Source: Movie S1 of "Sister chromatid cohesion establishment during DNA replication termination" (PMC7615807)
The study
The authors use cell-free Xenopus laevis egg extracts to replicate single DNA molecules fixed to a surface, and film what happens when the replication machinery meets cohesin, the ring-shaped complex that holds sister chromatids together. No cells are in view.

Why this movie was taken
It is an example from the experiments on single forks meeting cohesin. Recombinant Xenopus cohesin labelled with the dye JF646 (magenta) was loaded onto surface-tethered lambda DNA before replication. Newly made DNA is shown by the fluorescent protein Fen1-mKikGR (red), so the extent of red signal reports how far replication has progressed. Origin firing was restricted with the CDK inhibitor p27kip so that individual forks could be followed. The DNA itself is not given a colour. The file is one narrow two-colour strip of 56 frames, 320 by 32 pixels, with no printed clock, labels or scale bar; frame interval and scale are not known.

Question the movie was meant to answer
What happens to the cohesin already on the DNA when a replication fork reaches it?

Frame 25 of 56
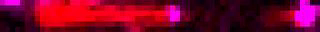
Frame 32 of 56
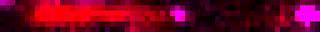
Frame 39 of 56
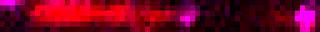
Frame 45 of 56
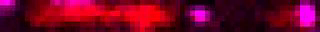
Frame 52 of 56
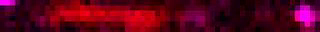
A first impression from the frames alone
Cohesin keeps advancing after both dense Fen1 fronts have stopped. Frames: by about frames 26 to 30 the outward Fen1 edge stops gaining and the dense inward front stays near its frame 25 position, yet cohesin moves on by more than its own width by frame 45 while the compact cluster hardly moves. Weak Fen1 reaches toward cohesin in some frames and is absent in others. Known: Fen1 marks PCNA-loaded DNA, not the helicase. Inference: either CMG and cohesin continue with very little Fen1/PCNA behind them (sparse lagging-strand processing, partial uncoupling or fast PCNA loss), or cohesin has left a paused fork and drifts ahead with its return blocked. These would be different biological states, and pushing alone does not explain the gap.

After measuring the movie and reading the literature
Cohesin outruns the bright Fen1-marked DNA tract
In one film of one DNA molecule, a moving cohesin ring advances faster than the bright edge of the label for newly made DNA, yet faint label remains close behind it, which fits a slowing fork with sparse label better than a ring that has broken free, although the fork motor itself is not visible.

Limits first. This is one fork on one DNA molecule, the helicase is not labelled, and the only other movie opened that shows Fen1 with cohesin, Movie S3, has no widening gap (0 of 1). The cause is therefore not tested.

What is seen: cohesin moves from pixel 174 to 199 over frames 25-45, smoothly, at about half its earlier speed, while static marks stay still. That is about 0.4 slowing to 0.2 kb/min, within the spread of CMG speeds in fig. S6C. The Fen1 front falls behind: its 30% contour gains 0.36 px per frame (0.25-0.49) against 1.13 for cohesin. But 'stopped' is too strong. The 30-50% contours still advance, the 60% contour is undecided, and a similar gap opened and closed at frames 21-28. The outward front did stop, then retreated as the whole tract dimmed.

The gap also is not dark. Fen1 just behind cohesin exceeds the mirror window ahead in 24 of 24 frames from 25 to 48, though it halves over that time. Over frames 25-48 the faint foot of the Fen1 slope advances at 0.90 px per frame, near cohesin, but for frames 33-48 alone the interval is too wide to say that it keeps pace. The outward fork, without a followed cohesin, also has a faint tail, though a shorter one.

The reading I favour, at 0.60, is a slowing fork that still pushes cohesin with sparse Fen1 on its newest DNA, exaggerated late by loss of label. Two limited controls help. In Movie S2 cohesin keeps a fixed distance from labelled CMG even when CMG nearly pauses (one event). In fig. S6A, without loaded fluorescent cohesin, CMG leads dense Fen1 by about 3 kb early on one of four fork arms, by eye; the other three do not clearly show it. Against it, the paper describes CMG at the Fen1 tip, and its Fig. 2G scores 21-27% of cohesins as moving away after CMG removal, so cohesin moving alone stays possible. Uncoupling cannot be excluded without CMG, RPA and nucleotide labels.

The paper plots this molecule, apparently as Fig. 1C, and marks it as sliding. The separation is visible there but not discussed in the text read. What remains new is a measured lag in a single example: a caution that the bright Fen1 edge may not mark the fork.

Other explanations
(a) Cohesin has left a paused fork and moves on alone: 0.15. For: CMG unseen; Fen1 behind it weakens; the paper scores 21-27% of cohesins as moving away from the site where converging CMGs were removed (Fig. 2G), so movement without the original replisome is possible. Against: small residuals and 15% backward steps; no drift from a nearly paused CMG in S2 (1 event).
(b) Real uncoupling, or a lasting lagging-strand processing defect: 0.12. For: Fen1 near cohesin is low and never fills in. Against: Fen1 is present. Not testable without CMG, RPA and nucleotide labels.
(c) Measurement alone (Fen1 bleaching or loss, denoising, clipping, cohesin colour masking red): 0.10. For: both edges retreat and the tract dims late; frames were denoised. Against: mid-tract signal is flat over fr 25-40 while the front already lags, and cohesin itself moves. It may dominate after fr 48.
(d) Drift or DNA relaxation: 0.03; static marks do not move.

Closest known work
Nearest opened: PMC7615807 (source; same molecule as Fig. 1C, sliding scored, separation plotted but not discussed). What is left as new: only the measured lag and the residual faint Fen1 in this one molecule. PMC7500940 (opened, passages): same Fen1 and p27 assay with histones, sliding with the bubble tip up to 25-30 kb; different obstacle, no growing gap in the passages read. PMC7619401 (opened, passages): purified yeast CMG mostly pushes or confines cohesin (passage 23/230), and free cohesin diffuses faster than CMG moves; no extract, no Fen1. PMC6525111 and PMC7619431 (abstracts only): slowed or continuing unwinding after leading-strand synthesis stops; no cohesin.

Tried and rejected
Drift (static spots fixed). Global Fen1 dimming as the only cause over fr 25-40 (mid-tract flat). A Fen1-free gap (24/24 frames show more behind than ahead). A fully stopped inward front (30-50% contours still advance; the 60% contour is undecided). My own earlier claim that the faint foot keeps pace throughout: withdrawn for fr 33-48 because its slope interval is too wide. A cohesin halo as the source of the faint tail: the mirror window is lower in 24/24 frames. S2 tracking failed twice on code errors, redone in a check. S6A was read by eye because figure files were not available to Python.

